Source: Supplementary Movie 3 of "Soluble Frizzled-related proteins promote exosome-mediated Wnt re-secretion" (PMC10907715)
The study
The authors use cultured cells and Xenopus embryos to ask whether different ways of carrying secreted Wnt proteins, such as binding proteins of the sFRP family and exosomes, affect one another.

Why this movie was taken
It is a live-imaging look at Wnt3a around cells that make sFRP2. Mouse L cells producing GFP-tagged Wnt3a were co-cultured with HEK293 cells producing sFRP2 (6:4) for 2 days. The movie is a magnified part of Supplementary Movie 2, which shows a whole colony of sFRP2-expressing HEK293 cells surrounded by the L cells; this crop centres on one sFRP2-expressing HEK293 cell. Green is GFP-Wnt3a. Magenta is FM 4-64 FX, a lipophilic dye that fluoresces on binding cell membranes and is itself quickly endocytosed; it was added to the living cells at the start. Single panel, confocal; whether it is one plane or a projection is not stated. One frame per minute, printed clock 1 to 31 min after dye addition. Scale bar 10 µm.

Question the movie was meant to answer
Where are the GFP-Wnt3a puncta relative to the membrane of an sFRP2-expressing cell, and how, if at all, do their positions change over about 30 min?

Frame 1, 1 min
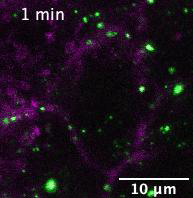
The cell outlined at the centre is an sFRP2-producing HEK293 cell receiving a signal it does not make: it lies inside the colony, no GFP-filled L cell is in view, and so the GFP-Wnt3a around it should have come from L cells some tens of micrometres away. Wnt3a is known to carry a lipid that makes it poorly soluble, so it travels with help, on binding proteins, in assemblies or on vesicles such as exosomes. Secreted sFRP2 binds Wnts and can also associate with cell-surface heparan sulfate, so it might hold Wnt3a at the membrane, release it or steer its uptake. The dye, which inserts into the outer membrane leaflet and enters by endocytosis, gives a surface reference and then a tracer of uptake.

At 1 min FM 4-64 FX has only begun to label the cell, drawing a faint, broken outline around a dark interior, so little dye has been internalised. After two days of co-culture, Wnt3a is already concentrated in discrete puncta. Many lie on or near the upper outline, while the largest, over 1 µm across and probably clusters, sit beyond it. The brightest puncta also give signal in the membrane channel this early, even away from the outline, so overlap there is not evidence of dye. A few puncta lie within the outline; they could be endocytosed Wnt3a or puncta on membrane above or below, which one frame cannot settle.

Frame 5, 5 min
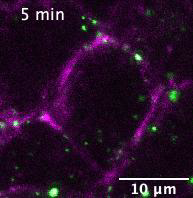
The dye is filling the outer leaflet faster than the cell internalises it: most of the outline appears between 1 and 2 min, then brightens more slowly, while the cytoplasm stays dark. FM 4-64 FX is therefore still mainly a surface marker, strongest where the cell abuts its neighbours, perhaps because two membranes lie together there.

Against this clearer border, Wnt3a puncta still line the upper margin. The bright one at the upper right shifts about 2 µm, from just outside the cell onto its border; relative to the border Wnt3a beside it, most of this approach is over by 3 min. Another beside the right flank closes about 1.5 µm toward the membrane but remains outside. Capture by surface-bound sFRP2 or heparan sulfate could do this, but so could shape change or focal drift, since neighbouring puncta move too.

One punctum lies about 2 µm inside the right margin and has dimmed; this could be internalised Wnt3a or Wnt3a on membrane above or below. No punctum is clearly seen crossing the membrane.

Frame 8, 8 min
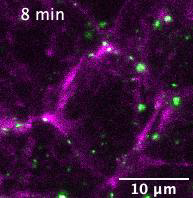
The upper border of the sFRP2 cell is moving toward the narrow end and carrying its Wnt3a with it. Over 3 min the border shifts about 1.4 µm, and the puncta along it, including the bright one at the upper right, move as far, while the left junction moves only about 0.6 µm and the narrow end hardly at all. This fits Wnt3a attached to the surface, perhaps by sFRP2 or heparan sulfate. Part of it is probably bulk drift, since puncta outside the cell move similarly.

The right margin now resolves into two membranes, supporting my guess of apposed cells; the right-flank punctum lies beside the gap, not clearly on the sFRP2 cell.

The punctum inside the right margin is bright again, so its earlier dimming was probably focus, not GFP loss. Faint dye now runs beside it, so it may sit on a membrane fold rather than be internalised. Dye haze beneath the upper border could be early endocytosis or out-of-plane membrane. No punctum is clearly seen crossing inward.

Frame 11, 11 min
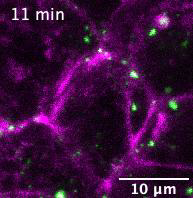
The sFRP2 cell's right side now shows a second boundary, which changes how its Wnt3a should be read. From 9 min a dye-labelled membrane runs along the inner side of the Wnt3a punctum I had placed inside the right margin and joins the old margin below, enclosing a dark, lens-shaped compartment with that punctum in it. The punctum now seems separated from the main cytoplasm, so it is weak evidence for uptake. The compartment could be an intercellular gap, a neighbour's thin process or a fold; the membrane probably appeared through dye entry, a focus shift or both.

The bright upper-right Wnt3a cluster sits near the top of this lens, where the inner and outer membranes converge, which is consistent with membrane contact but leaves open which cell's membrane it touches. It also gives membrane-channel signal, but no more above its surroundings than it did at 1 min, before much dye had bound, so this says nothing about whether it carries membrane or exosomes. Border puncta move about 1–1.4 µm, but the left junction now moves about 1 µm too, so much of this is shared drift. The interior remains largely dark, and no Wnt3a visibly crosses inward.

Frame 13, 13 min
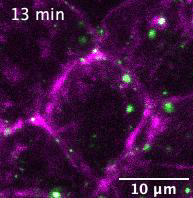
The sFRP2 cell may be starting to take in Wnt3a at its upper-right edge: the bright Wnt3a cluster there moves steadily inward, about 0.5 µm beyond the roughly 0.7 µm drift shared by its neighbours. By 13 min a faint dye-labelled border runs along its outer side, so it appears just inside the cell. Endocytosis, perhaps on an infolding membrane, would do this. So would membrane sliding past it as the focal plane changes, and focus probably does change here, because the lower-left border, with small Wnt3a puncta along it, sharpens over the same interval.

The inner membrane beside the second punctum fades at 12 min and is gone at 13 min, leaving that Wnt3a in dark interior about 2.5 µm from the outer margin. I was too quick to call it separated from the cytoplasm. The boundary may have been a transient fold or an overlapping neighbour's edge, so internalised Wnt3a is possible again, although its entry was not seen. The cluster lay by the same boundary, so if a neighbour overlapped here, the outer border alone does not prove that either Wnt3a body is in this cell.

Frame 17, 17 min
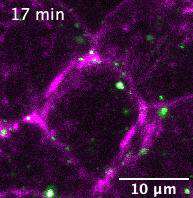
The sFRP2 cell now appears to hold the upper-right Wnt3a cluster inside its outline, the best evidence so far for uptake. The cluster moves steadily inward by about 1.4 µm, compared with about 0.6 µm for a small punctum on the adjoining border. It still abuts the membrane through 15–16 min, but by 17 min a dark gap separates them, with the border about 1.7 µm from the cluster's centre. Endocytosis, probably into a large vesicle, would explain this order, though nothing reports a vesicle membrane: the cluster's signal in the membrane channel is much as it was at 1 min. Overlying membrane, a tilting cell edge or the overlapping neighbour suggested at 9–12 min remains possible without depth information.

Most other border Wnt3a stays at the membrane, so inward movement is selective. The second interior punctum fades from 15 min and nearly disappears by 17 min. Acid quenching of GFP in an endosome could do this, but Wnt3a in the upper-right neighbour dims over the same minutes, making movement out of focus more likely.

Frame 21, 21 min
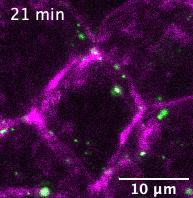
The sFRP2 cell is carrying the upper-right Wnt3a cluster deeper, as expected of an endocytosed cargo. The cluster moves steadily by about 0.8 µm, while Wnt3a on the adjoining border shifts only about 0.35 µm, and the distance from the cluster's centre to that border grows from about 1.7 to 2.1 µm. This modestly strengthens the case for uptake and makes a cluster merely abutting the border less likely, though overlying membrane is not excluded. The cluster stays compact and about 1 µm across as it moves, so Wnt3a travels inward as one body; whether an enclosing endosome or carried vesicles hold it together is not reported here.

The large right-flank Wnt3a stays outside this cell and resolves into two lobes, suggesting grouped puncta brought into focus rather than a splitting event. Small Wnt3a puncta sharpen inside the lower-left border around 20–21 min, but their entry is not seen and that border blurs, so a focal shift could expose them. Dye haze under the upper-left border spreads, fitting early endosomes or sloping membrane.

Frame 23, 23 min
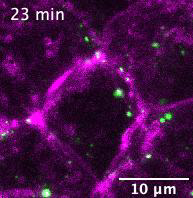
The sFRP2 cell keeps its upper-right Wnt3a cluster inside, but inward movement has paused. The cluster shifts about 0.4 µm, no more than the apex, left junction and border puncta, so its roughly 2 µm distance from the border holds. Two small Wnt3a puncta on that border now lie along a more continuous FM 4-64 FX line, placing the cluster more convincingly within the outline, though depth remains unknown.

The second interior Wnt3a punctum is probably back: a bright spot appears at 23 min, about 1.6 µm inside the right margin, near where one had faded. It keeps almost the same place relative to the apex but is about 0.8 µm closer to the margin, so the match is likely, not certain. If it is the same one, focus or movement in depth explains the loss better than acid quenching: Wnt3a in the upper-right neighbour vanished at 18 min and re-emerges at 23 min too. Dye patches also emerge in neighbouring cells while the lower-left interior puncta dim. The right-flank Wnt3a resolves into two puncta, supporting a pre-existing pair.

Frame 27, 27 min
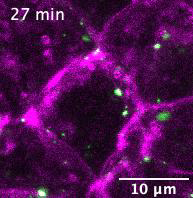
The sFRP2 cell still holds its Wnt3a cluster, but the cell shows no further inward transport: the cluster ends within about 0.2 µm of its 23-min position while the left junction shifts outward by about 0.7 µm, mostly after 25 min. The pause now exceeds 4 min, as for an endosome halted near the cortex, though a cluster pinned to overlying membrane would also stay put. The upper-right FM 4-64 FX border has become a broad, patchy band whose inner edge nearly reaches the cluster, and Wnt3a on it fades in and out. Rounded dye-labelled bodies of about 1 µm stand out in this band and under the apex, one of them ring-like at 26–27 min, so part of it is probably endosomes that have taken up dye; sloping membrane may add the rest, so I trust that outline less than at 23 min.

The second interior Wnt3a punctum persists and moves about 0.6 µm, mainly with the adjoining margin; dye haze surrounds it at 24–25 min, so it may be in a dye-labelled endosome or on a fold. In the upper-right neighbour, one Wnt3a punctum lies in a dye patch at 24–26 min, so such association is not unique to this cell. The right-flank pair merges only at 27 min, probably through blur.

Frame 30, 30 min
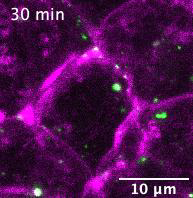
The sFRP2 cell still holds its large Wnt3a cluster about 2 µm inside the upper-right border, with no further inward transport. The cluster moves about 0.7 µm, but the left junction, apex and outside puncta drift about 0.3–0.8 µm the same way; any excess, at most about 0.4 µm, is toward the apex and border. That fits an endosome dwelling in the cell cortex. The broad FM 4-64 FX band here narrows by 29–30 min to a line studded with two Wnt3a puncta, restoring the outline I had distrusted and favouring a position inside over attachment to that edge.

The cluster looks rounder, but its size and total GFP-Wnt3a hardly change, so there is no sign that it gains cargo, breaks up or is degraded. A new optical section through it is the likelier cause, since the second interior punctum dims from 29 min and nearly vanishes, while the right-flank pair resolves again. No new Wnt3a visibly enters, and border puncta remain at the surface, so the inward movement seen earlier stays selective.

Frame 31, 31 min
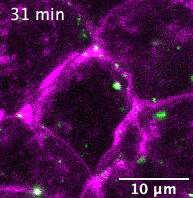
The sFRP2 cell ends the movie still holding its large Wnt3a cluster in what looks like the cortical cytoplasm. Over the last minute the cluster shifts only about 0.2 µm, with the border puncta, and stays nearly 2 µm inside the border. Its GFP remains bright about 14 min after it appeared to separate from the membrane. If it is in an endosome, that compartment is probably not yet strongly acidic, since EGFP loses half its fluorescence near pH 6 (PMC6032295), although the brightest pixels are clipped and would hide modest dimming. The right-flank pair blurs together again and the second interior punctum stays faint, both within the usual focus flicker.

Overall, one Wnt3a cluster moved from the surface to inside the outline, mostly by 21 min, then dwelt there, while other border Wnt3a stayed put. Endocytosis fits best, but depth is unresolved, and the dye does not show whether a membrane encloses the cluster. Without a cell lacking sFRP2 for comparison, this movie cannot show whether sFRP2 caused the capture or uptake.

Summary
Wnt3a made by L cells reaches an sFRP2-producing HEK293 cell inside its colony and collects as puncta at the surface, where sFRP2 or heparan sulfate might hold it. FM 4-64 FX outlines the cell within about 5 min and keeps brightening its border, while most of the interior stays dark through 31 min; rounded dye bodies, probably endosomes, stand out under the upper border from about 24 min. One bright Wnt3a cluster starts just outside the upper-right edge at 1 min and reaches the border by 3–5 min. It moves inward beyond shared drift from about 11 min, appears separated from the membrane by 17 min (about 1.7 µm from it) and lies about 2 µm inside by 21 min. It then dwells there, still bright, until 31 min. Endocytosis into a cortical compartment explains this sequence best, although membrane sliding over the cluster at another depth, or an overlapping neighbour, is not excluded. Other Wnt3a stays on the border, especially at the apex and left junction, while the large right-flank Wnt3a remains outside. Focus changes account for much of the flicker in smaller puncta: the second interior punctum and Wnt3a in the neighbouring cell disappear and return together.

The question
The movie answers partly. Wnt3a puncta lie outside the sFRP2 cell, along its membrane and apparently within its outline. Most border puncta move only with the membrane and shared drift. One cluster goes from just outside (1 min) to the border (5–11 min) to inside (17–21 min), then stays about 2 µm from the edge (23–31 min), which supports uptake. A second punctum, apparently inside from the start, fades and returns without a visible entry. Depth is unresolved, so location inside the cell is probable, not proven. Signal in the membrane channel within bright puncta cannot settle it, because it is as strong at 1 min, before much dye has bound. With no cell lacking sFRP2 shown, the movie cannot say whether sFRP2 causes capture or uptake.

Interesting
First, Wnt3a persists where several cell borders meet, at the apex and left junction (11–31 min), while the cluster moves in. These junctions could trap Wnt3a, or different binding sites could sort it: in Xenopus, N-sulfo-rich heparan sulfate associates with Wnt8 and is frequently internalised, whereas Frzb draws Wnt8 to N-acetyl-rich heparan sulfate, which rarely is (PMC5719454). Persistence is clear, sorting is a guess. Staining both heparan sulfate types in z-stacks, with and without sFRP2, would test it.

Second, at 9–12 min a second membrane encloses a dark compartment holding the second punctum, with the cluster near its top. It may be an intercellular gap, a fold or a neighbour's overlap, so both Wnt3a bodies might be outside the cytoplasm at first. Confidence is low, given focus changes. Z-stacks and a membrane-impermeant quencher would show which Wnt3a is still outside.

Third, the cluster stays bright and nearly stationary for about 14 min after apparent separation. It may occupy a compartment that matures slowly, or remain tethered to membrane. The dwell is clear, the compartment unknown. Rab5, Rab7 and LAMP1 markers, a pH-sensitive tag and dynamin inhibition would distinguish these; tagged CD63 with labelled sFRP2 would help separate exosomes from protein assemblies.

